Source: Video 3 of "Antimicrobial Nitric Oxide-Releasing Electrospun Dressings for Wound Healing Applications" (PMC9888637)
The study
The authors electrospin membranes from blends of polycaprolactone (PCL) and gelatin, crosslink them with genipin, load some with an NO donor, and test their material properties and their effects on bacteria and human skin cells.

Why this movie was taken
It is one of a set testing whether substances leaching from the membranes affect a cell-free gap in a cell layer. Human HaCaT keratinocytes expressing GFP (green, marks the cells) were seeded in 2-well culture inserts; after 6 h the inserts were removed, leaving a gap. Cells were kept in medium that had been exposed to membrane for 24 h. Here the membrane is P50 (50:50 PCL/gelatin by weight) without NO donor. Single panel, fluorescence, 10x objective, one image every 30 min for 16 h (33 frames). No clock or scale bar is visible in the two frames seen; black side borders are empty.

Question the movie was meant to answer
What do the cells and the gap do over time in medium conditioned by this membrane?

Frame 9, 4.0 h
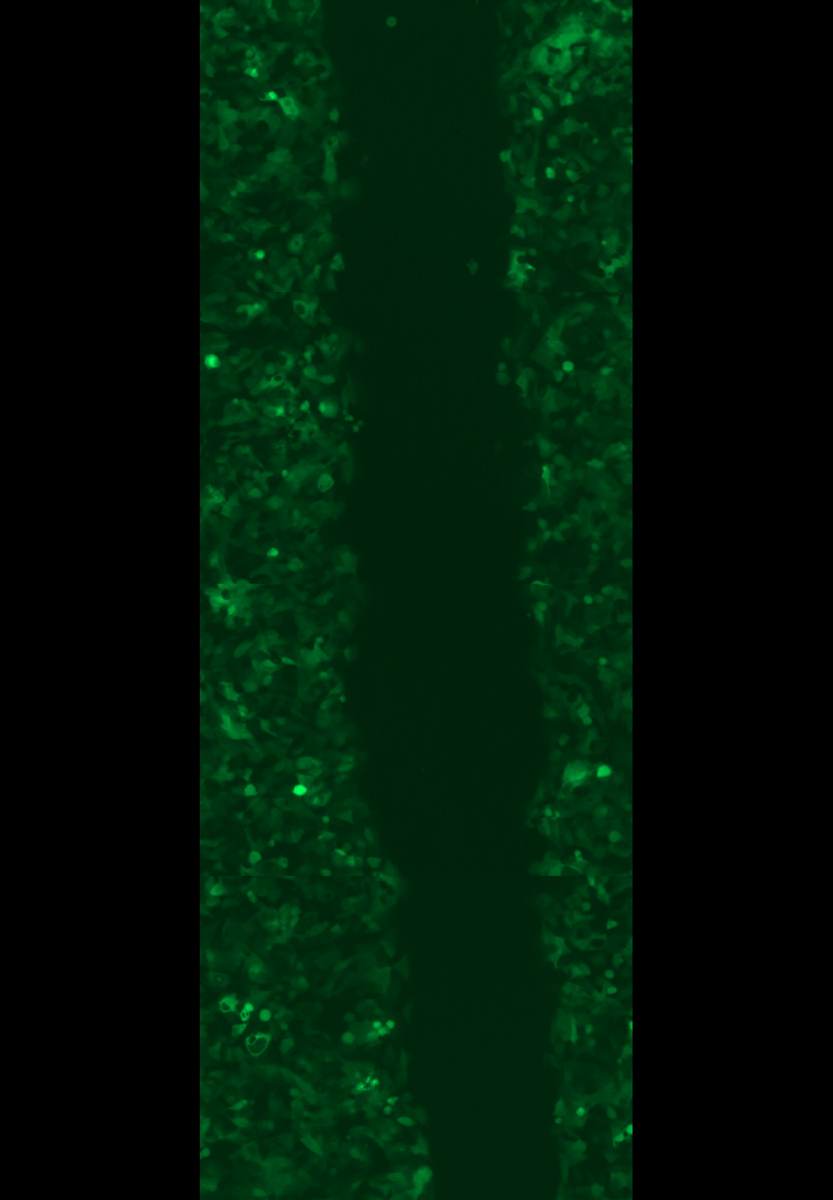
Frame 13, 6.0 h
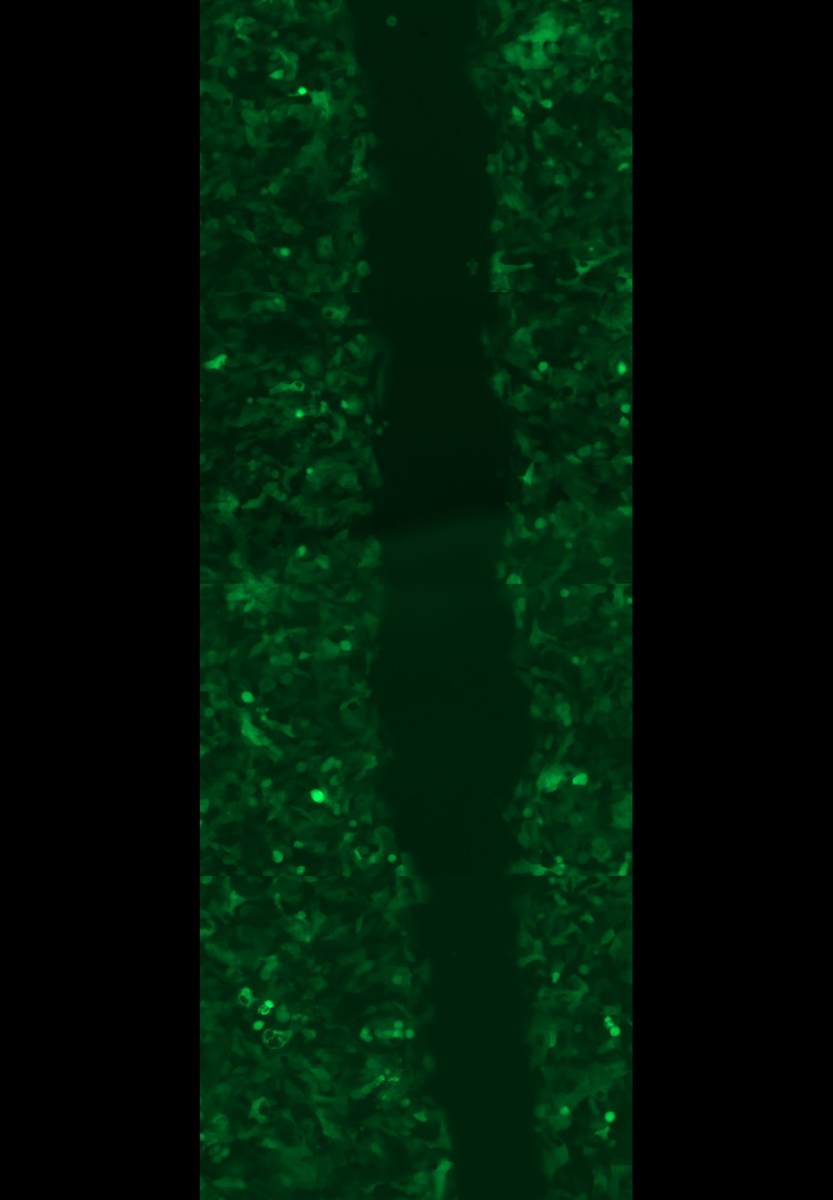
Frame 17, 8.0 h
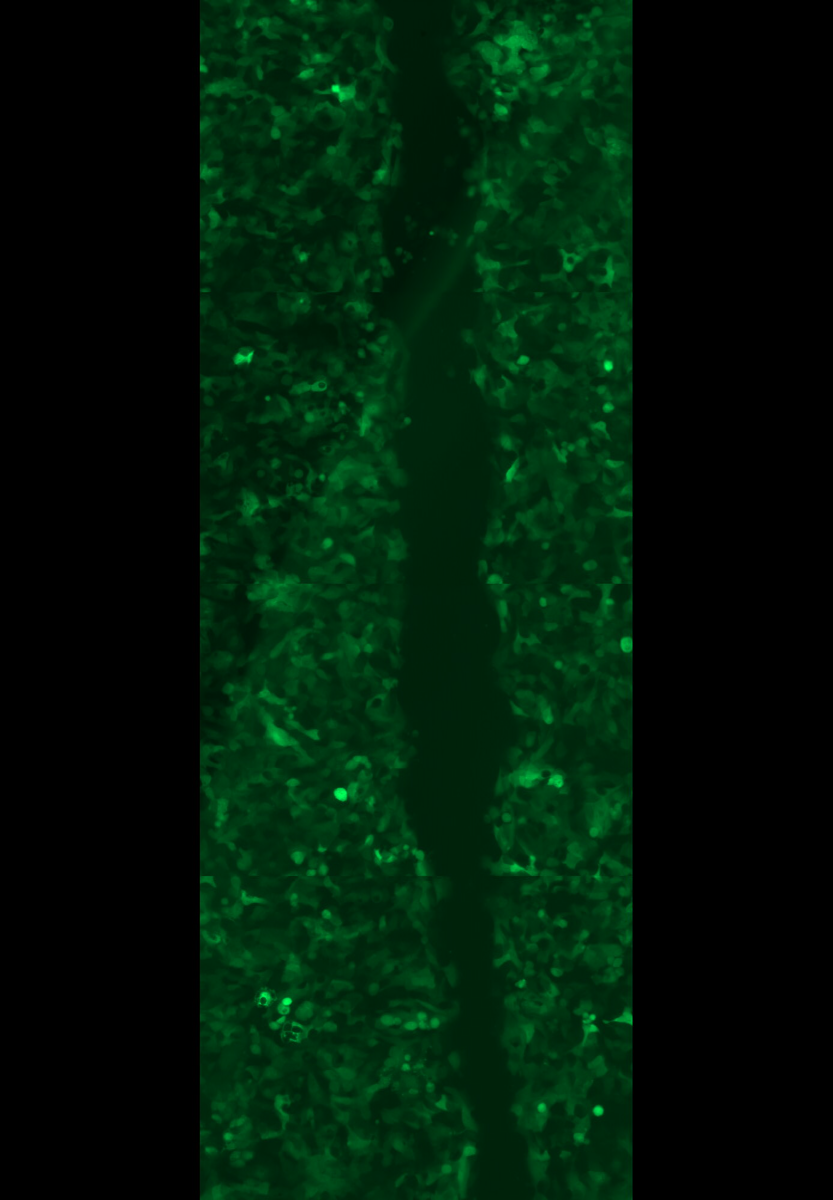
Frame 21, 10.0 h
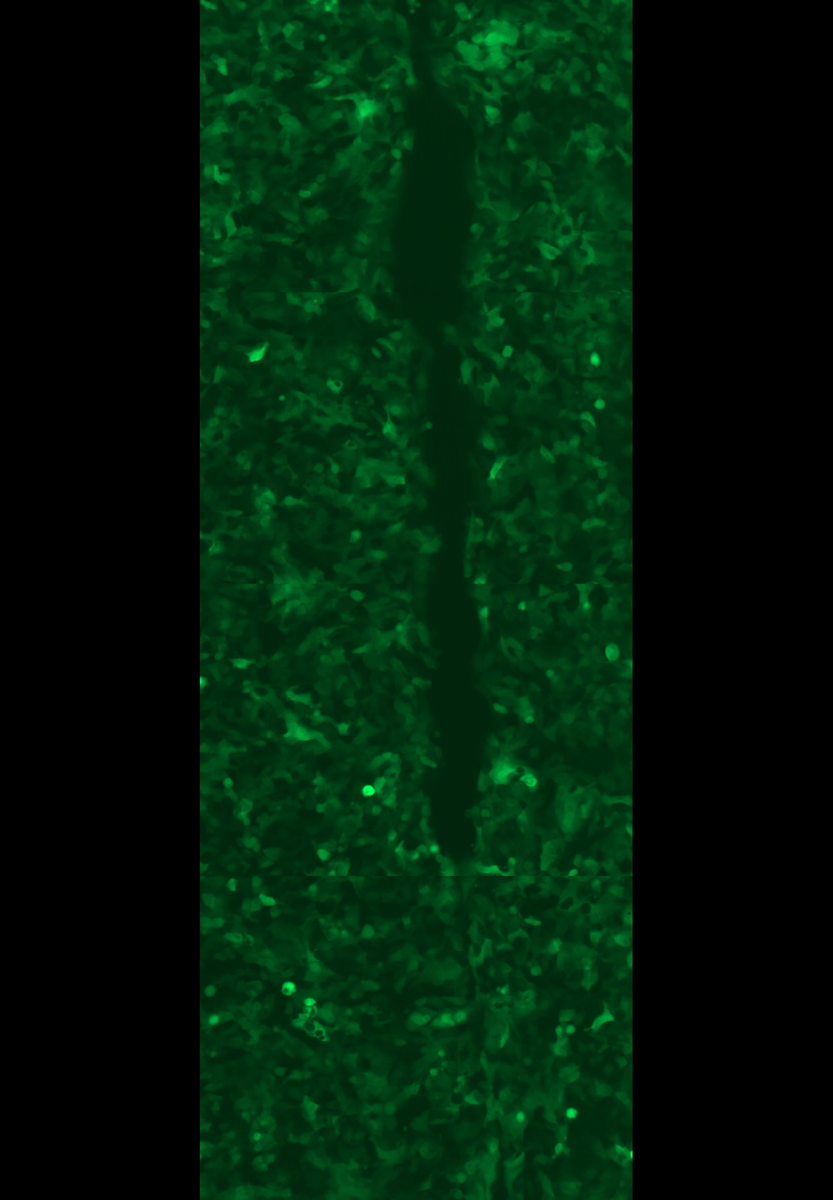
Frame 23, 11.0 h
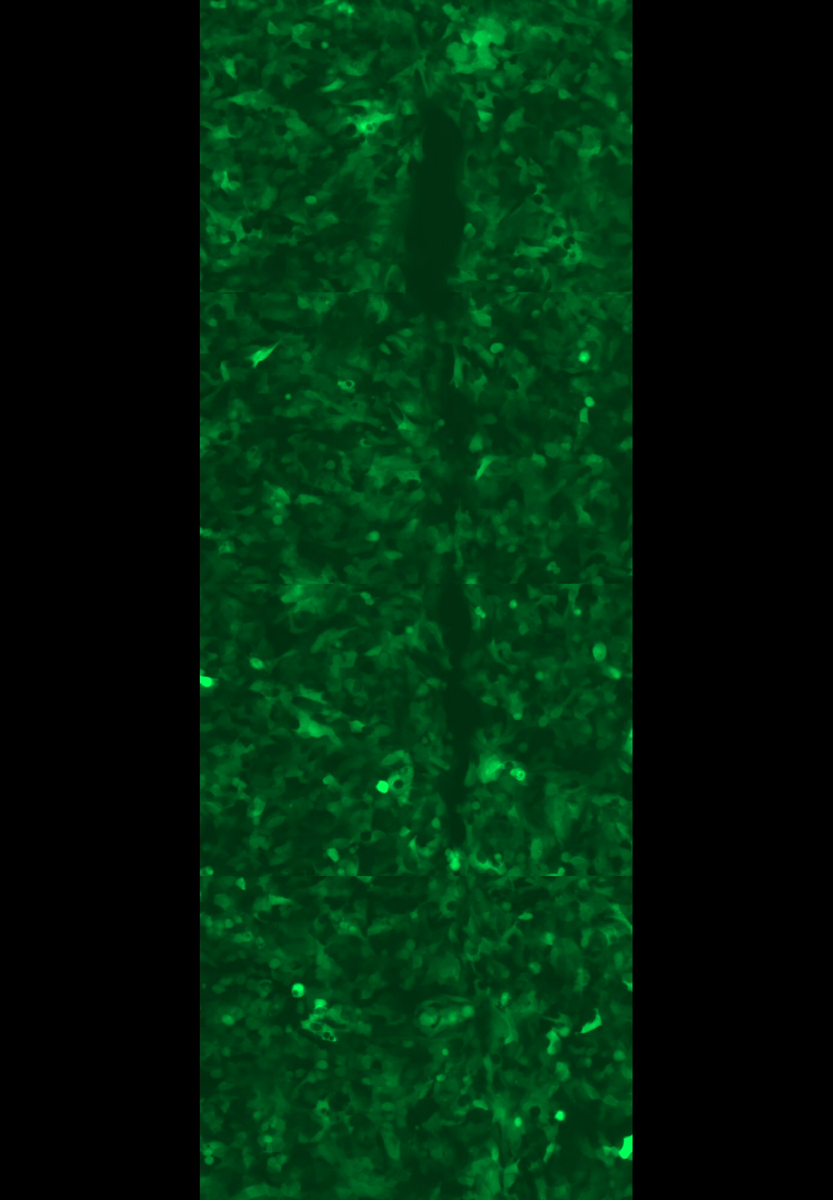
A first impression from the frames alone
Both unjoined sheets slow together at the wide pocket while a shadow passes, and the partner sheet, uncovered first, recovers first. Frames: a sharp-edged dim zone enters at about 5.5 h, rotates at about 7 h, withdraws from the partner sheet at about 7.5 to 8.5 h and leaves the bulging sheet last, by about 9.5 h. My tracked notes have both sheets at this stretch slowing after about 7 h to half speed or less, with the partner recovering first. The sheets are not yet in contact there, so simultaneous slowing suggests a shared outside cause and not a signal passed through junctions. Inference: a bubble, floating film or fragment could change oxygen, nutrients, flow or light dose, acting with a lag of an hour or more. Against this, the shadow also crossed the middle at about 6 to 6.5 h without a comparable stall. Margin shape, local density or biased tracking under changing light remain possible. It matters because it could distort any closure-rate comparison between membranes.

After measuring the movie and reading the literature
Skin-cell sheets stall beneath a drifting shadow
In one well, two facing skin-cell sheets both slowed sharply in the stretch where a sharp-edged dim zone, perhaps a bubble, lay over them, and mostly restarted one and a half to two and a half hours after it left; whether the object caused the stall is untested.

The missing test comes first. Whether the shadow caused the stall cannot be decided here: it is one event in one well, without phase contrast or a second shadow. Sliding the shadow map along the gap ranks the true alignment best of 15, p about 0.07.

What is seen is solid. Two HaCaT sheets close a gap in medium conditioned by a P50 membrane. At 5.5 h a sharp-edged dim zone enters from the top, reaches mid-field by 6-6.5 h, tilts and withdraws, leaving the right sheet before the left. In the stretch that becomes the last wide pocket, left speed falls from 7.6 to 2.1 px per half hour and right speed from 4.5 to about zero, starting at 7.0-7.5 h and lowest at 8.0-8.5 h. In rows 80-400, 8 of 8 sheet-bands drop below 0.6 of earlier speed, against 0 of 22 elsewhere. Brightness-independent edges and optical flow agree.

The right sheet is uncovered first in 4 of 4 row-matched bands and recovers first in 3 of 4, with one tie. Recovery trails uncovering by 1.5-2.5 h in 8 of 9 bands; one left band had not recovered by the end of tracking. In four other wells, 0 of 392 band-windows show both sheets below 0.6, though one late pocket reached 0.72 and 0.62. A fifth well was not measurable and the untreated control was not opened.

Several measurements cut against a simple exposure story. Of 11 bands flagged as covered at least 2 h, 4 did not fall below 0.6, one probably falsely flagged. Left row 400, covered 2.5 h, barely slowed; right row 320, covered 1.5 h, halved. Right rows 560-720 slowed 18-25% without flagged cover. Within the right sheet, uncovering time does not order recovery. I withdraw the threshold idea of my first draft.

Under the zone, background is lost while GFP is little changed in 8 of 10 comparisons, two being mixed. With the bright rim this suggests a bubble or thinned liquid; that is inference. Loose bodies appear in the pocket at 8.0 h only, hinting at mechanical disturbance.

Figure 11A prints the shaded frame; the passages read do not remark on it, and the plots give percentage closure only, with P50 fastest. The nearest opened work, PMC7712398, covers bubble injury of monolayers. What remains new is a reversible local slowing of two facing fronts coinciding with a drifting shadow: a caution for gap-closure assays, with the cause unproven.

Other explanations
Local margin shape, density or other coincidence (20%): not excluded with one event. Against: width at 7 h does not predict slowing (rho -0.22, p 0.24), and no late pocket in 4 measured wells falls below 0.6 in both sheets. For: other1's pocket slowed to 0.72/0.62, and some slowing here lies outside the cover.
Tracking bias from changing light (under 5%): brightness-normalised edges and optical flow agree, and there is no slowing in the first 1.5 h of shadow.
Reduced light dose (under 5%): GFP brightness little changed in 8 of 10 comparisons; 2 mixed.
Optical displacement near the rim (about 5%): may affect a frame, but the right sheet stays slow after uncovering.
Signal between sheets (under 5%): they are not in contact in the pocket then; a diffusible signal is not excluded.
Mechanical disturbance alone at 8.0 h (a version of the object explanation, not a separate share): fits loose bodies and the deepest stall, not slowing from 7.0-7.5 h.

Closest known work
PMC7712398 (opened, passages; nearest): an air bubble driven over lung epithelial monolayers to study stress injury; warns of detachment. Same: air-liquid boundary over a monolayer. Differs: forced and fast, no migrating front, no reversible stall in the passages read.
PMC10670461 (opened, passages): flow and stray bubbles detach adherent cancer cells. Same: bubbles dislodge cells. Differs: no gap closure.
PMC7813943 (listing abstract only): airway-reopening bubble injury.
PMC5221764 (listing abstract only): hypoxia induces keratinocyte migration, which speaks against simple low oxygen as the cause.
Left as new: a reversible slowing of two facing migrating sheets coinciding with a drifting shadow, in one well. Not found in 7 title-and-abstract searches, which is limited.

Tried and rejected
Fixed-debris tracking for drift jumped between objects; whole-frame registration used. Edge-based stall scan gave low values in other4, attributed to segmentation, unproven; optical flow used instead. First all-movie flow run returned nothing; repeated in parts. Gap width as predictor: no relation. Exposure threshold of about 2 h, in my first draft: withdrawn, contradicted by left row 400 and right row 320. Light dose: disfavoured, 8 of 10 comparisons. A shadow also crossed the top at 0.5 h (frame 2); its effect on speed was not measured. A global brightness jump at 10.5 h follows the right sheet's recovery and cannot explain the stall, but precedes part of the left's.

